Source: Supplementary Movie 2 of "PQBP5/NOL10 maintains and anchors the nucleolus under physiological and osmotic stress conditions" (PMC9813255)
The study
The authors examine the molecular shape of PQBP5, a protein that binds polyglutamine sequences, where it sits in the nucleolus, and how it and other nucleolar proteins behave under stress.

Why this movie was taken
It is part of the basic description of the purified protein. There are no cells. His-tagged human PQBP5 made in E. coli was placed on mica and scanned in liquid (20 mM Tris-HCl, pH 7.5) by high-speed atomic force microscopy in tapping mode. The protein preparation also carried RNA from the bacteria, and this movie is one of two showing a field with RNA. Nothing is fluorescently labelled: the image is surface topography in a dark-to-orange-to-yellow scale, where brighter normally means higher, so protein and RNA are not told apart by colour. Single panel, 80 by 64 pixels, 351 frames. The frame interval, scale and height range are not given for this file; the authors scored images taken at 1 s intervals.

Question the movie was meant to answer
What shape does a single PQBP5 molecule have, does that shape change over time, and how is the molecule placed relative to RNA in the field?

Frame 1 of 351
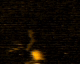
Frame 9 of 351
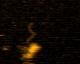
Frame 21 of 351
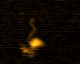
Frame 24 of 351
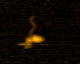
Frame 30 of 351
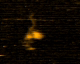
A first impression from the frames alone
The mobile chain stays on one side of the strand-core axis for about 277 frames, then crosses and visits both sides. In every sampled frame up to 271, the chain, lobe or lump lies in the same sector. That sector runs from along the strand, round one flank (9, 56, 92, 131, 161, 231, 248), to opposite the strand (111, 201, 211). The other flank stays empty although the chain is long enough to reach it. The notes place the first crossing at 278-281. After that the lump is on the new side at 281, 291, 292, 301, 311, 331 and 351, and back on the old side at 341. A freely swivelling tether should not respect such a boundary and then lose it. Possible causes (inference): the RNA acts as a fence or the chain is hooked on it, the linker exits one face of the core, or the core or RNA base is re-seated at about 278. The core's tapered trailing edge suggests that tip parachuting hides low material next to that flank. However, lumps are resolved there late, and parachuting would not hide an arm reaching well clear of the core.

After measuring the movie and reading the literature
A protein tail changes sides of an RNA
In one molecule, the floppy tail of a nucleolar protein never entered the area just right of a neighbouring RNA-like strand for about 277 frames, then crossed over the strand and mostly stayed on or beyond it, but a leftward lean and lasting changes of tail direction also occur in a molecule with no visible strand.

A tail of one PQBP5 molecule changed sides of a strand that the authors call RNA. Three tests that would assign the cause (trace against retrace, rotated scan, RNase) cannot be run, and the available control speaks partly against an RNA cause.

What is seen. The core sits at the strand's foot. Up to frame 277 the chain is in the quadrant just right of the strand in 0 of 268 measurable frames; from 278 it is there in 50 of 71. The change point is frame 279. The chain lies over the strand in 279-281 and its lump appears beyond it. Recording noise and core shape do not change. After that the chain does visit both sides: 17 of 71 frames are upper left, with 13 left/right changes of its centroid, several being a chain straddling the strand.

What is not. The whole right flank was never empty: the lower right holds the chain in 15 of 268 earlier frames.

The control. Movie 1 has no strand, yet its chain leans left in the same way, 148 frames against 28, compared with 218:42 here and 58:13 in Movie 3. It also changes preferred sector lastingly, at about frame 127, and Movie 3 does so at about frame 33. So neither a left bias nor a lasting switch requires a strand. Scan direction or the chain's exit face may cause the bias; the shared rightward taper of the cores and published parachuting tails allow the first, while symmetric PQBP-1 tail displacements weaken it.

What remains particular is the location and strength of the switch. Resampled Movie 1 angles leave the upper right empty for 268 frames in about 1% of trials and never fill it to 50 of 71. But the significance of the change point falls from none in 3000 at 20-frame blocks to p = 0.043 at 70-frame blocks, as expected of few independent samples from one molecule.

My inference: a slow, left-biased chain came to lie on the strand, and contact helps hold it there (about 40%). A firm fence is ruled out by the later changes of side. Core re-seating (25%) and chance (20%) remain open; the core centre is steady, but strand ends shift by a few pixels in traces partly contaminated by the chain.

The paper reports tail-RNA contact through a transient globule but no sidedness. This is a modest new case, n = 1.

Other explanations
A. Core or linker re-seating at about 278, about 25%. For: sudden, lasting. Against: core centre stays within 1 px (270-290) and the old sector is revisited at about 335-345. Not excluded: a round core could rotate unseen. Strand evidence is mixed: mid-strand is steady, but the traced top moved about 1-2 px left and the lower strand trace moved right (-3.9 to +2.0 px near the core). Lower rows are contaminated by chain; with the chain clear of the strand they are close (-1.3 before, -2.0 in 339-344). 
B. Chance in a slowly reorienting chain, about 20% (raised). For: orientation correlation 0.55 at 20 frames; Movie 1 has a 162-frame run without an upper-right visit and lasting sector changes; p = 0.043 with 70-frame blocks. Against: resampling, which cannot represent variation between molecules. 
C. Scan or tip effect as the cause of the switch, about 15%; as a contributor to the left bias, about 40%. For: shared bias and core taper. Against for the switch: stable noise and core profile, right-side lumps well beyond the core. 
D. Missed chain in the upper right before 278: unlikely; the same measure finds it in 50/71 later frames.

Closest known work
Nearest: PMC9813255 (source, opened): same molecule, mobile tail and transient tail-RNA contact. New here: only the frame-by-frame angle, the 0/268 to 50/71 change and the strand-free comparison. 
PMC9776203 (opened, passages): HS-AFM of disordered proteins on mica; PQBP-1 tail displacement along the fast-scan axis symmetric about zero, parameters independent of imaging rate, end-to-end distance uncorrelated between frames. No RNA and no side occupancy; it weakens a tip-sweeping account without excluding it. 
PMC10077026 (opened, passages): trace and retrace exert different torques and feedback errors; no tail sidedness. 
PMC7496922 (opened, passages): parachuting tails and lateral tip forces; no disordered tail. 
PMC7731963 (opened, passages): APOBEC3G domain distance on ssDNA; no strand-side measure in the passages read. 
PMC5681550 (abstract only): Cas9 flexibility on DNA.

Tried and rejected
Splice, detection or noise change at 278: rejected. Fully empty right flank before 278: rejected. Strand as sole cause of one-sidedness: rejected. Strand as a firm fence: rejected after counting 13 later left/right changes. My earlier claim of only three crossings is withdrawn. Lasting sector switch as unique to the strand: rejected. Simple free rotor: 0.1% or fewer of simulations leave the avoided sector nearly empty, but Movie 1 shows that a free rotor is the wrong baseline. Same RNA in Movies 2 and 3: undecided. Strand identity as RNA is the authors' reading; frame time of 0.07 s is stamped for Movie 1 only.

